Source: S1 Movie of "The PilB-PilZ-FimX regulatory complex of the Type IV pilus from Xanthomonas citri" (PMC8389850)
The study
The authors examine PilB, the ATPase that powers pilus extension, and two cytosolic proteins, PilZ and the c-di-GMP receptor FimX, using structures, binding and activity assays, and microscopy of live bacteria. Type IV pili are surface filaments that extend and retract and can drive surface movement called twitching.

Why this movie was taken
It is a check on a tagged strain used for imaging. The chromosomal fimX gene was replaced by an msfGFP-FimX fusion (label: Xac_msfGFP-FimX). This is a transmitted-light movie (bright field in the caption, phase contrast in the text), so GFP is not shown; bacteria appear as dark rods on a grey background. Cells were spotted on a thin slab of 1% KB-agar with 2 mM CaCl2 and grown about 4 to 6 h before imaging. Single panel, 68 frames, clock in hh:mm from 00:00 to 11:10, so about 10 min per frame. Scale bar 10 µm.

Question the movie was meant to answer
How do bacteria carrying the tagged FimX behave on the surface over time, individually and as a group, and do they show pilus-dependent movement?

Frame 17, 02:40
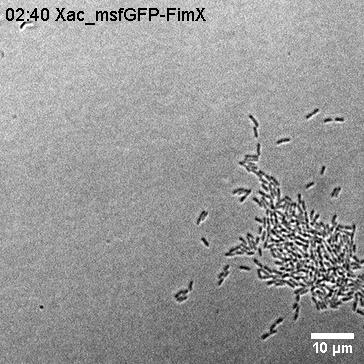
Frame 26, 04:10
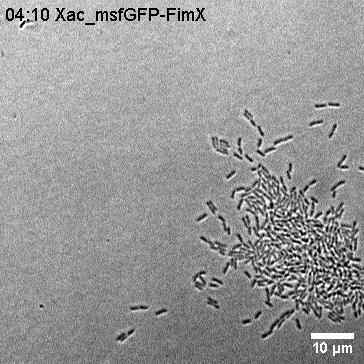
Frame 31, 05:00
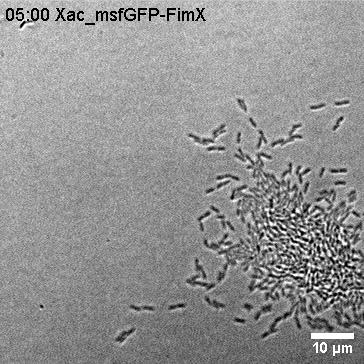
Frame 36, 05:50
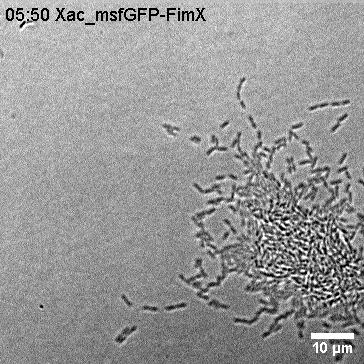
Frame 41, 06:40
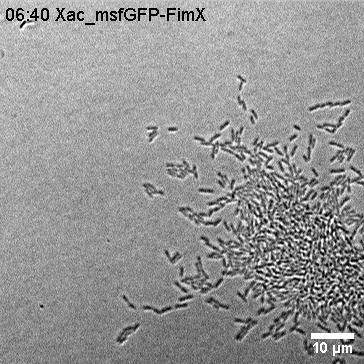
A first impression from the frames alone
Motility may fade as cells become isolated, while small groups keep producing bursts. Frames: several cells or pairs that travel away from the colony then settle and mainly divide in place: the leading cell after about 01:40, the upper right pair that becomes a line, the lower left pair after about 04:10, and the upper left traveller and its daughters after about 09:30. Many later bursts come from groups of several cells. Counterexamples exist: the upper left traveller moved alone for roughly an hour, and other lone cells crawled back. Known from other work: twitching by cells in contact in rafts is common in pseudomonads. Inference: pilus activity or traction may depend on recent contact, a shared liquid film, or a state inherited from the crowded colony that decays over time.

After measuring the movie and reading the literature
Stalled lone cells mostly reflect a selection effect
Several bacteria that crawled away from the colony did stop and divide in place, but lone cells were not clearly less mobile than small groups, and the apparent fading with time alone depends on whether cells that jump far are kept in the count.

What could not be tested comes first: no pilus-null movie, no contact or wetness manipulation, 10-minute frames, and automatic links not checked by hand. Cause is therefore inferred throughout, for cells outside the colony in four movies.

Bacteria of the tagged FimX strain leave the colony alone or in small groups, and some stop. All 3 named places show a stall: upper-right travellers settle into a line, a lower-left pair or trio settles and divides, and an upper-left single creeps, then its daughters stay put. The lower-left case was itself a small group. A late small raft does keep moving. Drift is negligible.

The wider claim is that cells lose motility with isolation while groups keep it. Singles moved in 9% of 473 intervals and pairs or trios in 6% of 69. Time-matched, cell-weighted differences favoured groups slightly, 0 to +0.09, and group movement is underestimated because neighbours refill vacated pixels; in the PilZ and PilB movies the sign was mixed. Singles far from neighbours moved somewhat less than near ones, 7% of 67 against 13% of 143, yet in sister movies 30-42% of far-single intervals still held a move.

Time alone first seemed to matter: the move rate fell from about 0.15 to 0.02-0.03, and all three sister movies fell too with narrow linking. That curve is biased, since a cell that jumps far is counted as new. Allowing longer jumps changed the paired result from 7 of 24 lineages falling and 3 rising (p=0.028) to 6 falling and 7 rising (p=0.53). In PilZ 7 of 10 rose and 2 fell, in PilB 4 of 8 rose and 3 fell. Against this reading, the main movie stays at 0.02 beyond two hours, the 30 px test gives p=0.05, PilQ falls at every limit on few lineages, and wide links may invent moves. A real modest decline is not ruled out.

The best reading, about 60%, is that twitching comes in bursts, with recent movers more likely to move again in 4 of 4 movies, and that we follow the resting cells longest. Fixed fast and slow classes can produce such a decline in a simulation with arbitrary rates. Wetness may add: single movement ranged from 0.00 to 0.24 over the movie.

FimX foci were seen in 3 of 10 isolated observations, too few to use. The source passages and S11 Fig report migration alone and in groups, without speeds. The nearest other paper opened simulates pausing twitchers and rafts, not a decay after contact.

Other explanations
1. True decay of pilus activity or traction after losing contact. For: named stalls; 14 px paired p=0.028; PilQ pooled fall. Against: 0 of 2 testable sister movies fade within lineages at 45 px, and groups do not clearly move more per cell. About 18%; no pili seen, contact not manipulated.
2. Local wetness or surface conditions. For: single mobility varies over the movie from 0.00 to 0.24 and falls slightly with distance, 13% to 7%. Against: no film visible; in sister movies singles >4 um away still moved in 42% of 53 (PilZ), 30% of 23 (PilB), 41% of 22 (PilQ) intervals, v 58%, 28%, 50% for near ones. About 15%, as a contributor; untested.
3. Side-by-side rafts pull better. For: late moving objects often look like such rafts; PilB groups exceed singles in median vacated fraction, 0.31 v 0.16. Against: in PilB cell-weighted time bins groups are lower in 3 of 4 (-0.31, +0.06, -0.08, -0.04), PilZ bins are mixed (+0.45, -0.19, +0.05, -0.29, +0.11). Pair shape is untestable: 6 in-line objects. About 10%, as a contributor.
4. Drift or repeated frames: excluded as main cause. About 1%.
Contributors overlap, so values need not sum to one.

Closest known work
Nearest opened: PMC8389850 (keyword passages), the source: same movie, reports migration alone and in small groups, not fading.
PMC7330051 (keyword passages): simulated P. aeruginosa-like twitchers; single twitchers pause between retractions, rafts emerge with coverage, isolated individuals remain free to explore. Same: intermittent single motion and rafts. Differs: simulation, no decay after separation. It cites Semmler 1999; I recall, but did not read, that isolated cells on agar there seldom move: a lead only.
PMC11868832 (keyword passages): P. aeruginosa collision responses and colony edge; no time-since-contact test in passages read.
Not opened, search openings only: PMC5385500, PMC4355966, PMC11423576.
What is left as new: only the counts of stalling in X. citri, which do not establish a new behaviour. Searches in checks returned no Xanthomonas study of speed against time alone.

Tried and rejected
First colony mask broke up inside the multilayer and counted interior fragments as singles; replaced. In-line v side-by-side pairs: too few in-line objects. Narrow-link age curve taken alone: a jump resets the clock. PilB movie crashed in one analysis and was rerun after registration; one false shift at frame 50 was set to zero. First FimX focus count contaminated by interior cells; PilZ isolated count by debris.

